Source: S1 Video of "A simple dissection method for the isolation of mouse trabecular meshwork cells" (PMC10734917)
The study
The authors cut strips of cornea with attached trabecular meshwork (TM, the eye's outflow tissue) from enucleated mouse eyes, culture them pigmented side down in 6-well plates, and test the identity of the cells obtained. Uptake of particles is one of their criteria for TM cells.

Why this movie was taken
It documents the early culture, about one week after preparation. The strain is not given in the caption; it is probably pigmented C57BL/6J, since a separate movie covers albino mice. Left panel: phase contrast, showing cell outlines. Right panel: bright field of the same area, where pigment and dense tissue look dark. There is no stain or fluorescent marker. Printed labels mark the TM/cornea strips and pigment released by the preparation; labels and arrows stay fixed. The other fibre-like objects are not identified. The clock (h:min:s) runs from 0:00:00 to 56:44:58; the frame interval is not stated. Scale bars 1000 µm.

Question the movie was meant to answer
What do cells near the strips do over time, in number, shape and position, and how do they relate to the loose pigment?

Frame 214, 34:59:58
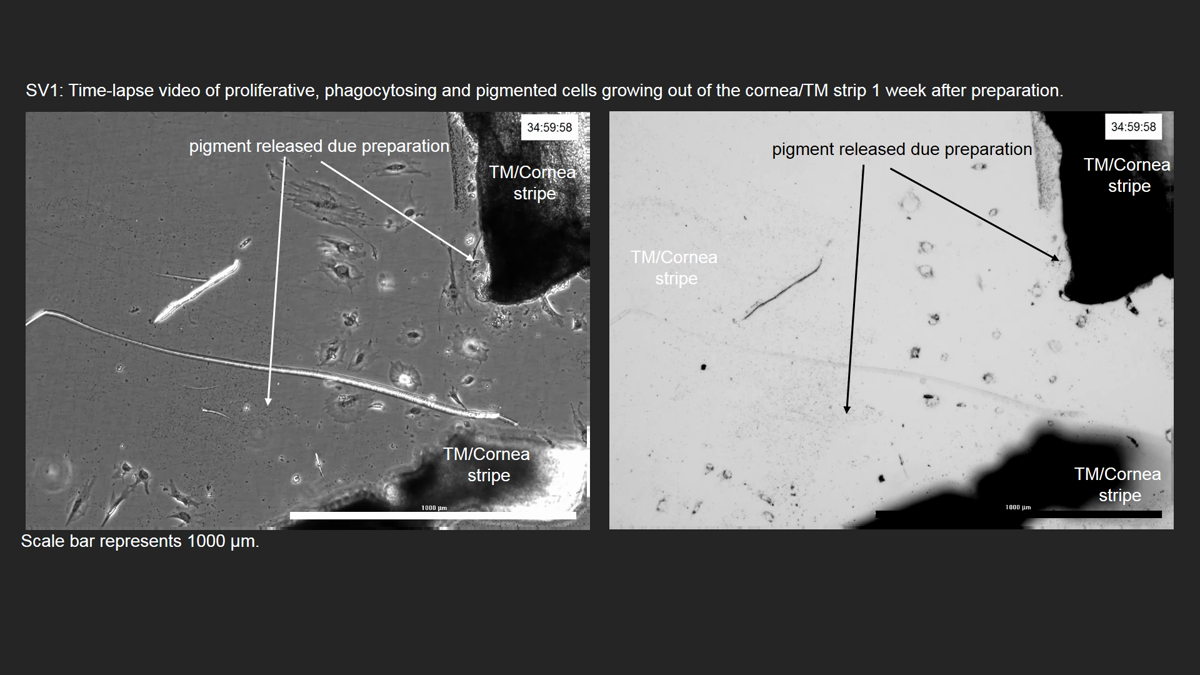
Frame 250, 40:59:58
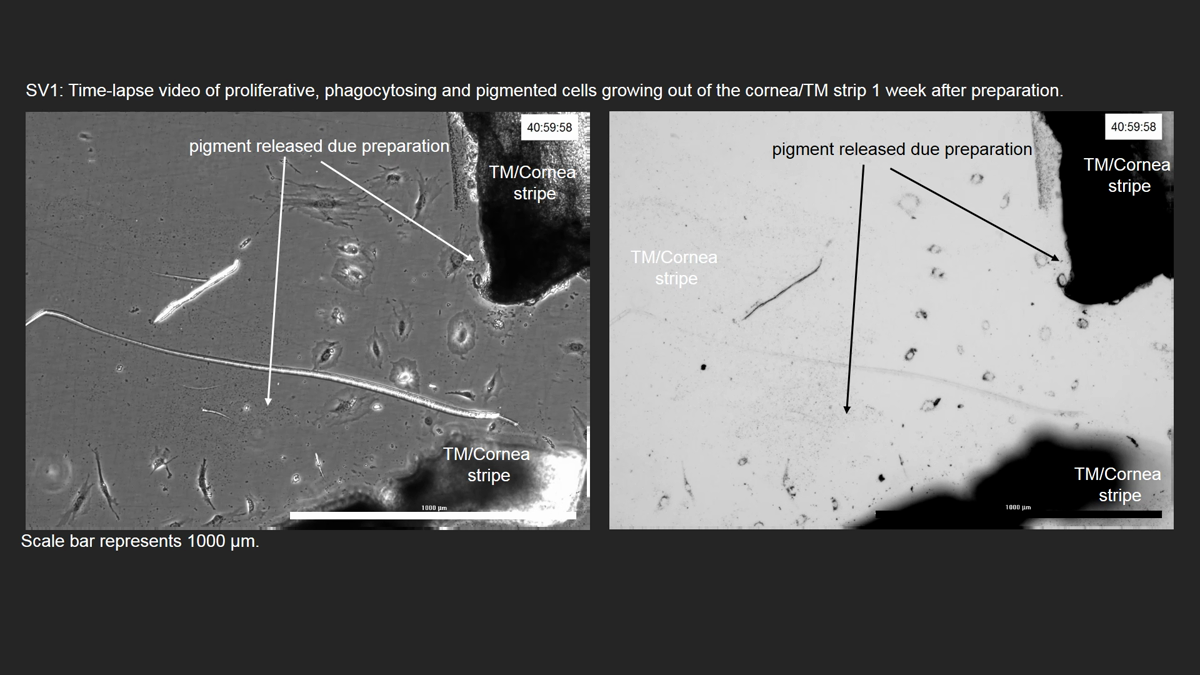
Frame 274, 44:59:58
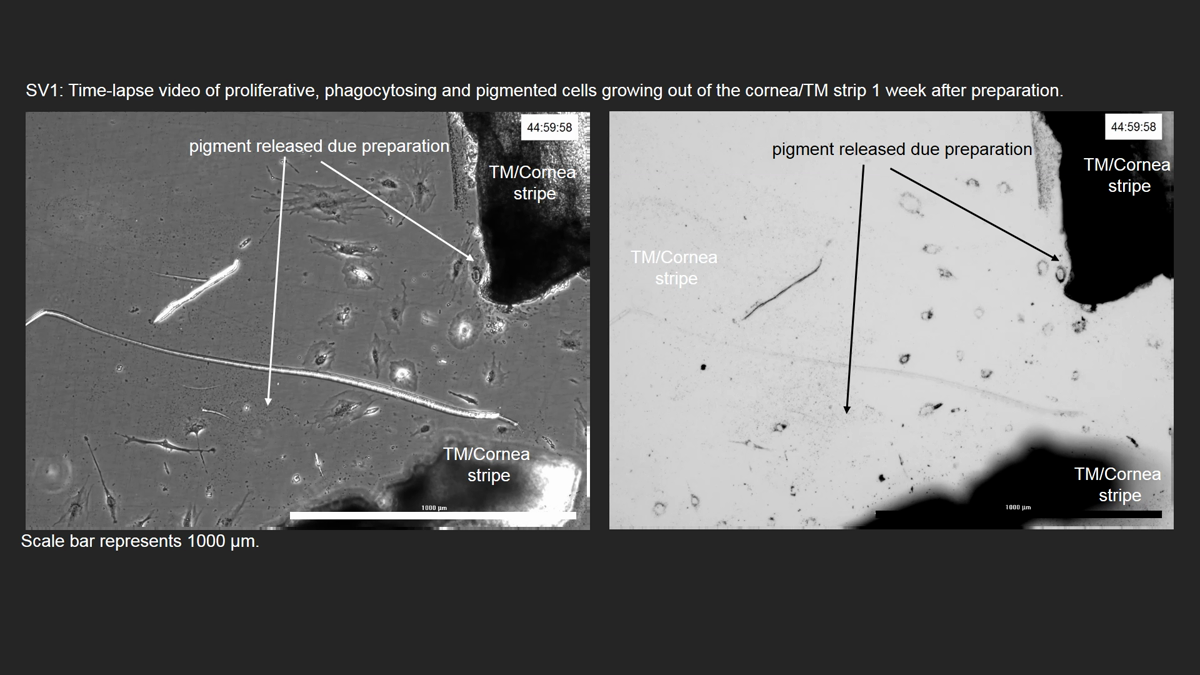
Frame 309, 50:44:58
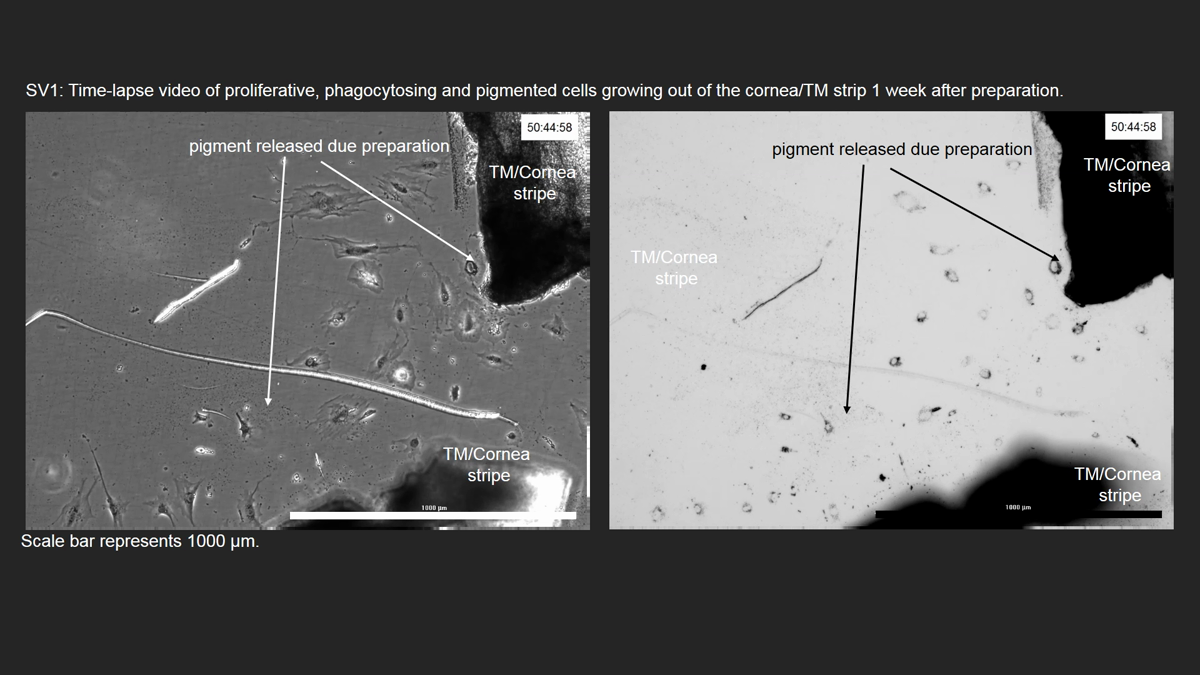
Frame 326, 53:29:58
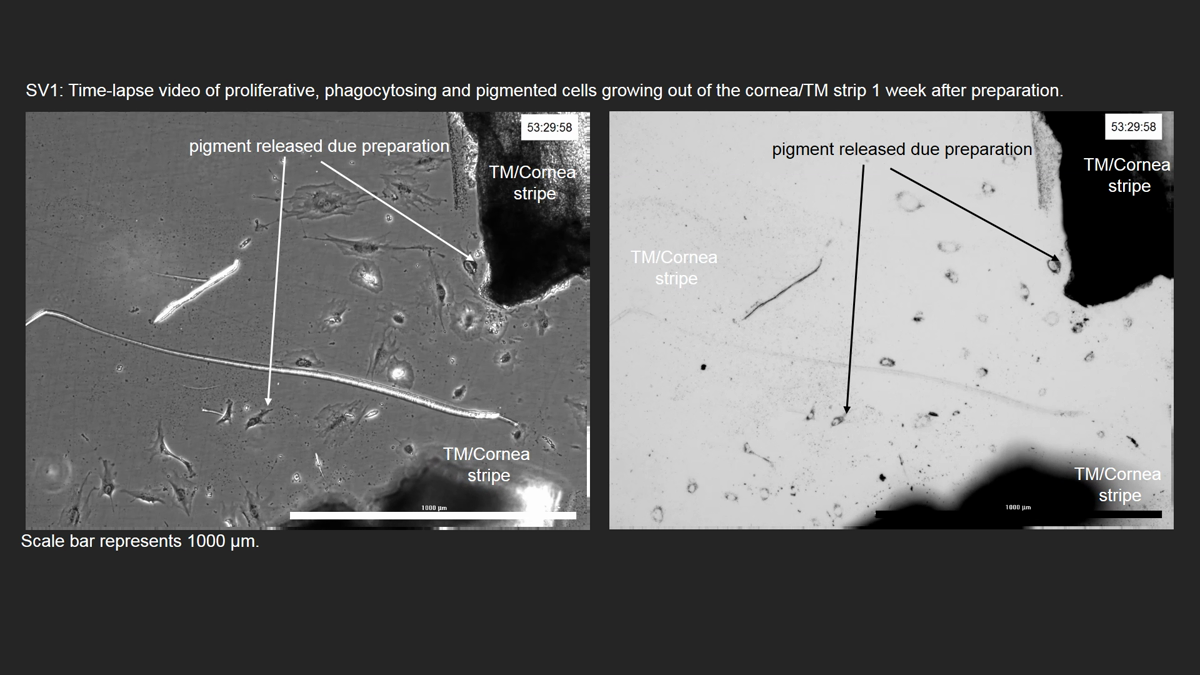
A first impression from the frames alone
Dark grains accumulate on ground that was fairly clean, the opposite of the clearance elsewhere. Seen: few grains lie below the upper strip's tip early on, but later sheets show a growing cluster of separate dark specks around the pigmented cell there and more scattered toward the middle of the gap. Meanwhile, ground beyond the lower strip loses fine granules. Inference: pigment may be redistributed as well as removed, by expulsion from loaded cells, fragments left by retracting or dying cells, shedding from the strip, or grains gathered by the resident cell. Expulsion would matter most, because it would make pigment load a balance of uptake and release. Settling debris is a simpler explanation.

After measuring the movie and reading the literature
New dark specks: settling debris, some captured by cells
Dark specks do build up beneath the tissue strip's tip, but most new ground grains appear on open ground and two of three free dark bodies that could be followed ended up at a cell, which fits settling debris and ordinary uptake better than cells spitting pigment out.

What cannot be tested comes first: no stain, membrane marker or labelled pulse-chase exists here, so pigment identity, internalisation and release are inferred.

The dark specks under the upper strip's tip are real, but begin earlier than stated: beside the resident cell from about frame 46, with a large one at 74-76. Drift is negligible and no general focus change is seen.

Two things were lumped together. The conspicuous cluster lies within the phase outline of one spread, vacuolated cell. Absorbance around its nucleus rises about 2.9-fold, from 27.7 to about 80, with a dip to 52 at frames 248-270, when the clump stood off the ring. The clump shifts about 1 pixel per distinct frame while ground grains move about 0.1. Two specks merge into a bar at 186-190. This is one cell.

The second is fine grains on the ground. The detector gives 32 in the gap, or 28 per 10^4 pixels, against 5.1, 2.4 and 0 in three cell-free regions, with injected grains recovered equally well. Viewing all 32 left 26 true candidates: about 21 appear on open ground and 5 at or beside a cell margin. Many are faint. Uniform settling is unlikely; settling near the strips fits.

Three dark bodies could be followed after arriving off-cell. One appears at frame 282 on ground empty in 281, rests about six hours, then joins a neighbouring cell at 314-326 with combined absorbance level near 20. One appears near the resident cell at 74-76 and reaches its ring by about 100. The third, from 271-273, clumps with ground grains and is still free at 345. So 2 of 3 reached a cell.

Best explanation (about 80%): debris shed or suspended near the strips settles locally, and cells collect some of it. Expulsion as the main source is unlikely (about 7%): I saw no release, and load rises overall. It is not excluded, given the 15-minute step, the 5 of 26 grains at margins, the dip, and the late break-up of the clump; the test of cell cover at onset was null and weak. Strip, dying cell and passing loaded cell cannot be told apart as sources.

The source paper states in words that outgrowing cells take up released pigment, citing this movie; none of its figures shows a time course. Engulfment of melanosome clusters by fibroblasts is filmed elsewhere, and pigment uptake by trabecular cells is published. The albino movie cannot test pigment. Accumulation is confirmed; gathering by one resident cell is supported; expulsion is not.

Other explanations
Shedding by the strip or by loaded or dying cells at its edge, as the source of the debris: about 60%, compatible with the main explanation. For: new grains are denser beside the strips; specks appear where a loaded edge cell sat at frames 276-306 and after another leaves at 44-56. Against: in 0 cases did I see a particle leave a cell.

Expulsion by living loaded cells as the main source: about 7%. For: 5 of 26 new gap grains lie at or beside a cell margin at onset; ring absorbance dips 67.5 > 52.2 at frames 226-270, while the dark clump stands off the ring at 253-266, so part of the dip is the clump leaving the measured disc (inference); the clump breaks up at 316-345. Against: about 21 of 26 appear on open ground; absorbance recovers to about 80; a lamella surrounds the late pieces. The cover test (14.5 versus 14.6, p = 0.76) included the 6 false detections and had no positive control, so it is weak.

Fragments of a dying resident cell: about 10%. For: strong vacuolation. Against: it gains pigment and keeps a spread margin to frame 343.

Uniform sedimentation alone: less than 5%. Cell-free far ground gains at least 4-fold fewer grains with equal sensitivity.

Focus or drift artefact: less than 2%.

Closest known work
Nearest: PMC7461560 (opened at passages): time-lapse of human dermal fibroblasts moving toward and engulfing secreted melanosome clusters, with absorbance rising to 48 h, and uptake of degraded melanocytes. Same: capture of dark clumps and a rising load. Differs: skin cells and purified clusters. Left as new here: only the local count of debris settling beside explants, a minor culture detail.
PMC10734917 (source, opened at passages): states pigment uptake in words; no counts, no deposition.
PMC5882895 (opened at passages): pig trabecular cells with about 1 um pigment granules in the cytoplasm and phagolysosomes; no single-particle time-lapse in the passages read.
PMC5915754, PMC3329506, PMC3700899 (abstract openings only): pigment challenge or pigment dispersion in trabecular cells or tissue.

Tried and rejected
Simple spot counts were too coarse, since ring cells count as spots; the gap count there is flat and did not support the finding. Step-like onset detection with injected controls replaced them, and viewing its 32 gap hits removed 6. The raw map is contaminated by strip edges, text, the fibre and the retreating strip. The cell-cover test was null without a positive control. An automatic census of compact dark specks (66 tracks of 4 or more observations, printed list cut at the end) is dominated by pieces of perinuclear rings and gives no capture rate; it served only to check the three hand-followed bodies. Linked-speck absorbance fails when clumps merge or touch the strip. The albino movie cannot test pigment.

